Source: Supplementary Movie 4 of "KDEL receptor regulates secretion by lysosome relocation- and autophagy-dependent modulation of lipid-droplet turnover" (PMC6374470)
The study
The authors work with cultured human cells and ask how KDEL receptor signalling at the Golgi relates to lysosome position, autophagy, lipid droplets and protein secretion. One part looks at the autophagy cargo receptor p62/SQSTM1, lipid droplets and the dynein light chain DynLRB1.

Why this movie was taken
It is one of a set of live confocal movies comparing p62 and DynLRB1 variants. H4 cells transiently co-express wild-type p62/SQSTM1-mCherry and DynLRB1-S73A, a variant that cannot be phosphorylated at serine 73. DynLRB1 itself is not visible. Lipid droplets are stained with BODIPY 493/503 (presumably green); p62-mCherry is presumably the magenta channel. A large view is on the left, with two smaller panels on the right that appear to be enlargements; their source regions are not stated. Cells were kept at 37°C. The printed clock runs from 00:00 to 09:30, read as min:s, so about 5 s per frame over 115 frames. No scale bar is given.

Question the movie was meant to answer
In cells expressing this DynLRB1 variant, do p62 puncta and lipid droplets contact each other, how often, and how do they move?

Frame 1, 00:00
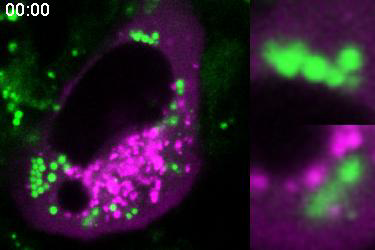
This H4 cell is handling two cargoes that could meet during lipophagy: lipid droplets, which store neutral lipid under a phospholipid monolayer, and p62, a receptor that oligomerizes, binds ubiquitinated cargo and links it to LC3 on autophagosome membranes. Dynein normally carries autophagosomes and lysosomes toward microtubule minus ends, usually near the nucleus, and DynLRB1 is one of its light chains. The unseen S73A variant tests whether phosphorylation at serine 73 matters for bringing p62 and droplets together; endogenous DynLRB1 is probably still present.

At the start, the cell holds p62-mCherry in two pools: a diffuse cytosolic one, largely absent from the nucleus, and dozens of puncta crowded against one side of it. That crowding fits minus-end gathering, though overexpression may add puncta and a single frame cannot show transport. Most droplets sit apart from this crowd, packed beside a round p62-free compartment (perhaps a vacuole or nuclear lobe) or lined up at the far nuclear pole. The upper enlargement, apparently that row, has no p62 puncta; the lower, apparently beside the round compartment, has puncta next to droplets. A few more lie within or beside the p62 crowd. Such proximity may be chance, so contacts must be judged by whether pairs persist or move together. Neighbouring cells contain droplets but no detectable p62-mCherry, so they appear untransfected.

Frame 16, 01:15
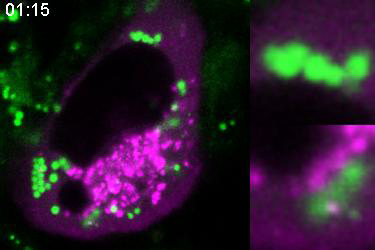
The cell keeps most of its droplets and p62 apart over these 75 seconds: puncta jostle within the crowd beside the nucleus, with little net travel, while the packed droplets and the row at the far nuclear pole barely shift. One p62 punctum appears near that row at about 00:50 and is gone ten seconds later, so it came close without visibly attaching, or moved out of focus. A faint p62 spot also settles among the packed droplets by 01:15.

The better contact candidate is below the round compartment, where a p62 punctum stays beside the dim, elongated droplet group and overlaps it more clearly by 01:15. The group's upper droplet is also touched by p62 for a single time point at 00:40. A droplet inside the crowd keeps overlapping p62 signal, and one along the nuclear flank gains overlap in the last ten seconds. Persistence makes tethering plausible, but crowding or stacking in depth could also hold them together. Neighbouring p62 puncta repeatedly close up and separate, which looks more like local jostling than sustained dynein transport. The S73A effect cannot be judged without the comparison movies.

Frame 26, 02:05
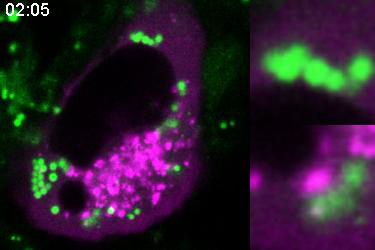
The cell's p62 and droplets make two kinds of encounter here, brief and lasting. The droplet on the nuclear flank that had just gained p62 overlap loses it by 01:20 and stays put, so that contact lasted about ten seconds, or was a punctum passing above or below. The upper droplet of the group below the round compartment is touched for a single time point at 02:00. Lower in that group, the small p62 spot still rides on the elongated droplets, ending near their lower tip. Next to it, the blurred p62 band resolves by 01:40 into a bright punctum that keeps abutting the droplets to 02:05. This may be p62 bodies clustering, or a punctum moving into focus. The droplet in the crowd keeps its p62 overlap.

None of these pairs travels far, so they show persistence without directed transport; p62 may be tethering droplets, or crowding may hold both in place. The faint p62 spot among the packed droplets also stays in one place, so that group is not wholly free of p62, though most of its members are. The nuclear-pole row only wobbles at its end droplet and attracts no visible p62.

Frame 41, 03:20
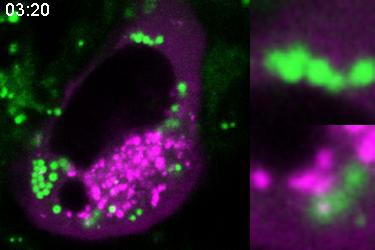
The cell keeps its longest-lived p62-droplet pairing while p62 bodies beside it rearrange. The small p62 spot still overlaps the lower part of the elongated droplet group below the round compartment, and the droplet inside the p62 crowd also keeps its overlap. Lasting more than a minute, these pairs look less like chance passes, although none travels far and stacking in depth remains possible.

Next to the droplet group, the round p62 punctum draws out into a band by about 02:30 and stays elongated, probably through several bodies lining up, while another sharpens above it. At 03:10 a small p62 punctum touches the upper droplet of this group, but by 03:20 it has gone: another brief encounter. p62 also sits beside the upper nuclear-flank droplet until at least 02:40, then is gone by 03:20, leaving the droplet in place.

The nuclear-pole row flexes only at its end and still gathers no p62 puncta, so contact remains confined to a few droplets.

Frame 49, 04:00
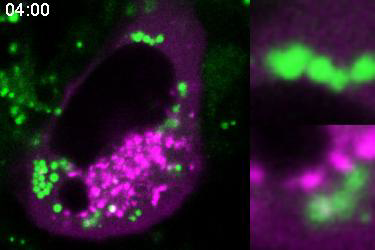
The cell swaps which p62 body meets the droplet group below the round compartment. The elongated p62 band, still pressed against the droplets at 03:25, has drawn back by 03:35 and rounds up into a compact punctum with a narrow gap beside it. The p62 body above it is lost at 03:30, then is bright again by 03:55 and lies closer to the upper droplet, touching its edge at 04:00. Fading and return within 25 seconds suggests movement through the focal plane rather than p62 assembly, so this may be a fresh contact or a body drifting into view. The small p62 spot on the lower droplet has become fainter and more diffuse, weakening the case for a stable tether there.

The droplet inside the p62 crowd changes most: p62 signal over it rises by about half between 03:25 and 03:50, while its lipid signal barely changes. More p62 may be gathering on its surface, or a p62 body may have moved directly over it; a loss of focus on the droplet would not explain the rise. It does not travel and remains the most persistent pair. The nuclear-pole row still gathers no p62 puncta. Contact turns over locally, with no sign of p62 and droplets being carried together.

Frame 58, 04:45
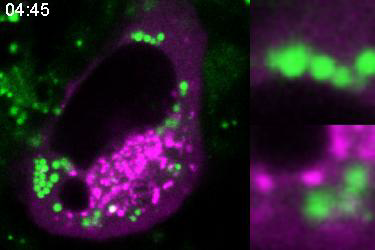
The droplet group below the round compartment loses one p62 contact and shifts another, so p62 here seems to move between droplets rather than stay bound to one. The p62 body touching the upper droplet at 04:00 overlaps its tip at 04:10, still abuts it at 04:15, and has drawn back by 04:20, a contact of roughly 20 seconds. Meanwhile the faint p62 spot leaves the lower droplet by 04:10, lies beside it for about 10 seconds, and from 04:30 p62 signal overlaps the dim middle droplet. This could be one spot changing partners, or different bodies crossing the focal plane. The elongated group also resolves into more distinct droplets, so its members are probably not firmly bound together.

A second lasting pair forms at the crowd's outer edge, where p62 comes to overlap the dimmer of two neighbouring droplets from about 04:10 and is still there at 04:45. Nearby, a bent p62 structure separates into two rods, suggesting neighbouring bodies rather than one rigid assembly. The droplet within the crowd keeps its strengthened p62 overlap, and the nuclear-pole row still has none.

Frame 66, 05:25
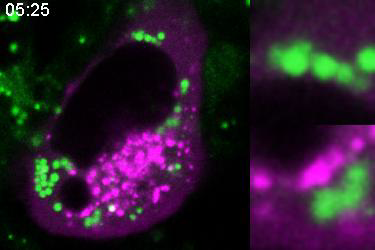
The cell brings a second p62 body alongside the droplet group below the round compartment. This larger body leaves the crowd's edge and follows the compartment's border toward a small p62 punctum, slowly until about 05:10, then faster. The two meet by 05:15 and form one continuous band beside the droplets through 05:25. This could be oligomeric p62 bodies coalescing or separate structures pressed together. The short, directed step might be motor-driven, but it leads away from the crowd, so it is not obviously dynein gathering p62 there.

The droplets also close ranks: the dim middle one brightens and bridges its neighbours, while the p62 signal over it disappears. That contact was therefore transient or out-of-plane overlap, and the new band runs beside the droplets rather than over them.

At the crowd's outer edge, the two p62 rods meet again, supporting repeated contact between separate bodies, and the dimmer droplet nearby keeps the p62 it gained. The droplet in the crowd keeps its own; the nuclear-pole row still has none.

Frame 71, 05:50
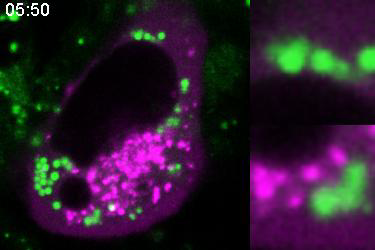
The p62 band beside the droplet group comes apart, which argues against the stable coalescence considered earlier: these were probably separate bodies pressed together. The largest body continues along the round compartment's border, pulling clear by 05:40 and meeting the next p62 punctum by 05:50. Its sustained course away from the crowd could reflect motor transport, but the droplets stay behind, so it was not towing them.

Other p62 bodies take its place. One touches the upper droplet at 05:30, another presses against the lower droplet at 05:45 and leaves a gap by 05:50, while p62 again lies at the upper droplet's tip. The droplets themselves briefly split at 05:40 and rejoin within 5 seconds, consistent with loose clustering or a focal shift, not fusion.

The two p62 rods at the crowd's edge part again. The droplet in the crowd keeps its p62; a punctum appears in the cytoplasm toward the nuclear-pole row without reaching it.

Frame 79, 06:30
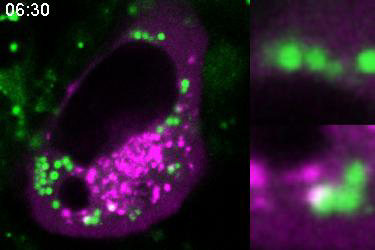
A p62 body now makes the most convincing droplet contact so far, staying with one droplet while changing position around its edge. The large body that had moved away appears to reverse: at 06:05 a bright p62 body lies about a droplet's width from the lower droplet in the group below the round compartment. By 06:10 that spot is empty and p62 overlaps the droplet's underside, probably the same body after a fast step of about two droplet diameters. It then presses against the droplet's side at 06:15 and 06:20 with little overlap, and climbs onto its upper shoulder by 06:30. About 20 seconds of contact around a nearly stationary droplet suggests a mobile surface association, which crowding alone explains less well, though successive bodies or movement in depth remain possible. The droplet is not carried away. Another p62 body remains at the compartment's border, facing the lone droplet there.

The p62 at the upper droplet's tip is gone by 06:05. A nuclear-flank droplet gains p62 overlap, clearest at 06:30; the crowd's and outer-edge droplets keep theirs. The nuclear-pole row still has none, and its middle droplets dim while its end droplet stays bright, so they are probably leaving the focal plane rather than bleaching.

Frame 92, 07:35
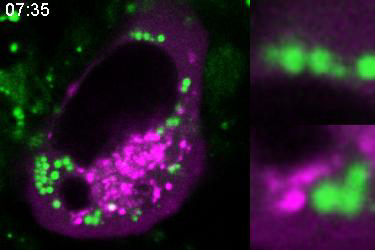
The p62 body keeps its hold on the droplet group below the round compartment while moving from one droplet to the next, which strengthens the case for a mobile surface association. It still overlaps the first lower droplet at 06:40, lies between the two at 06:45, and by 06:50 covers the neighbour. It stays there past 07:00, spreads outward at 07:15, has shifted back between the lower droplets by 07:25, and at 07:30 sits on the first droplet's near edge. By 07:35 a bright p62 body lies just off that droplet. Each step continues the last, so this is probably one body crossing over, returning and leaving. Contact since 06:10 lasted about 80 seconds, yet the droplets hardly moved, so it neither towed them nor stayed fixed to one.

A second encounter occurs on the lone droplet beside the round compartment: a p62 body moves along the compartment's border, touches it by 06:40 and overlaps it most at 06:55. The p62 signal then becomes fainter, but remains raised over this droplet at 07:35.

The nuclear-flank, outer-edge and crowd droplets still show p62; the nuclear-pole row remains without it.

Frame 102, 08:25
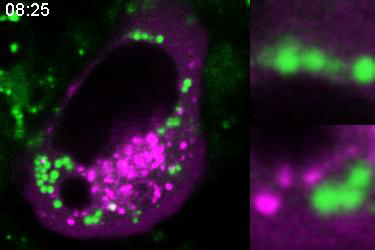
The droplet group below the round compartment is now left without overlapping p62, so even its 80-second association was reversible. The bright p62 body beside the first droplet withdraws between 07:35 and 07:50, covering a little more than a droplet diameter, then stalls. It moves away from both the droplets and the p62 crowd, and the droplets stay behind, so the p62 body leaves without towing them. A short motor-driven run is possible, but so is a diffusive step. A smaller lobe trails it at 07:45 and 07:50, then is lost by 07:55; it may have coalesced or left focus. The neighbouring p62 band breaks into two puncta that approach and separate, again fitting discrete bodies.

The p62 on the lone droplet fades to background between about 07:50 and 08:05. A faint p62 body meanwhile appears between it and the packed droplets, and by 08:10 overlaps the nearest packed droplet, where it stays. This could be the same body passing to a new partner, or another coming into focus. A second p62 spot brightens higher in the packed group at 08:25. The crowd, outer-edge and nuclear-flank droplets keep their p62; the nuclear-pole row still has none.

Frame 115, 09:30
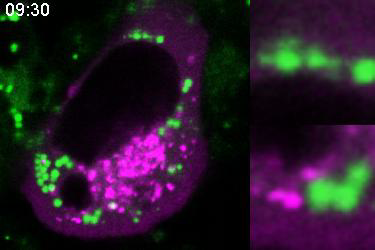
The p62 body that had withdrawn now comes back toward the droplet group below the round compartment, so leaving was not final. It covers about a droplet diameter over the 65 seconds and by 09:30 sits just off the first droplet without overlap. It alternates between a round and a two-lobed outline, so the earlier loss of its lobe was probably rotation or a focal shift rather than coalescence. A return like this fits bidirectional transport or confined diffusion. Another p62 body presses onto the first droplet's shoulder by 08:35 and remains at its edge at 09:30, almost a minute of local contact without towing.

The packed droplets, earlier almost free of p62, now hold two lasting spots: one on the droplet nearest the round compartment, one higher in the group, both still present at 09:30 after about a minute or more. The nuclear-flank droplet has lost its p62, while the crowd's and outer-edge droplets keep theirs. The nuclear-pole row has none.

With this DynLRB1 variant, p62 still reaches some droplets, a few of them for minutes, without visibly carrying them; whether S73A weakens these contacts needs the comparison movies.

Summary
P62 oligomerizes and can link ubiquitinated cargo to LC3 on autophagosome membranes, so it could bring lipid droplets into lipophagy; dynein normally gathers autophagosomes near the nucleus. This cell kept most p62 bodies crowded against one side of the nucleus and most droplets apart from them, beside a round p62-free compartment or at the far nuclear pole. The clearest exchanges were at a small droplet group below that compartment. Contacts there were brief at first, about 20 seconds around 04:00–04:15. At 05:15 p62 bodies formed a band beside the droplets, which came apart by 05:40. From 06:10 p62 moved around one droplet, onto its neighbour and back, leaving after 07:30; the body withdrew by 07:50 and returned near the group by 09:30. A lone droplet beside the compartment held p62 from about 06:40 to 07:50, and the packed droplets held two p62 spots from 08:10–08:25 to the end. One droplet inside the crowd overlapped p62 throughout, more strongly after 03:25–03:50, and one at the crowd's outer edge from about 04:10. The nuclear-pole row wobbled and partly dimmed, probably by leaving focus, and gained no p62 puncta.

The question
Largely answered for this cell. With DynLRB1-S73A present, p62 still contacts some droplets, but only a minority: about 8% had a p62 punctum within about a quarter of a droplet diameter, against 7% at shifted positions, so overall contact barely exceeds chance. The same rough count gave 41% against 27% in the companion movie of wild-type p62 without the variant, and 26% against 20% with phosphomimetic S73D, where large p62 bodies stayed docked on droplets for the whole recording. This fits weaker contact with S73A, but each movie is a single field with its own density and display scaling. Individual contacts lasted from seconds to about 80 seconds in the droplet group (06:10–07:30; 06:30 shows strong overlap), and throughout for the crowd's droplet. p62 bodies jostled locally, with a few short directed steps; droplets mostly wobbled in place, and no pair visibly travelled together. Overlap may be stacking in depth, so a firm effect needs many cells.

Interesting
First, p62 seems to move over a droplet's surface, onto its neighbour and back (06:10–07:30). This could mean weak, multivalent binding to the droplet coat. Confidence is moderate: the path is continuous apart from fast steps, but successive bodies could look the same. Fast volumetric imaging with single-body tracking, plus p62 mutants lacking ubiquitin or LC3 binding, would test it.

Second, adjoining p62 bodies repeatedly touch and separate without lasting fusion (05:15–05:40). In other cells p62 bodies can fuse (PMC5939046) yet can also be slow, low-liquidity gels on which autophagosomes form (PMC7782522), so these may be gel-like condensates or membrane-enclosed autophagosomes. Repeated separation is well supported; the explanation is uncertain. FRAP, LC3 labelling and correlative electron microscopy would distinguish these.

Third, droplets differ in access to p62: the crowd's droplet gains more, while the nuclear-pole row gains none. In ethanol-treated hepatocytes p62 colocalizes on droplets with ubiquitin and perilipin 1 (PMC5614958), so a coat mark could select droplets here, or position alone could decide. The difference is clear in this cell, its cause a guess. Ubiquitin and perilipin staining, and forced droplet relocation, would test it.

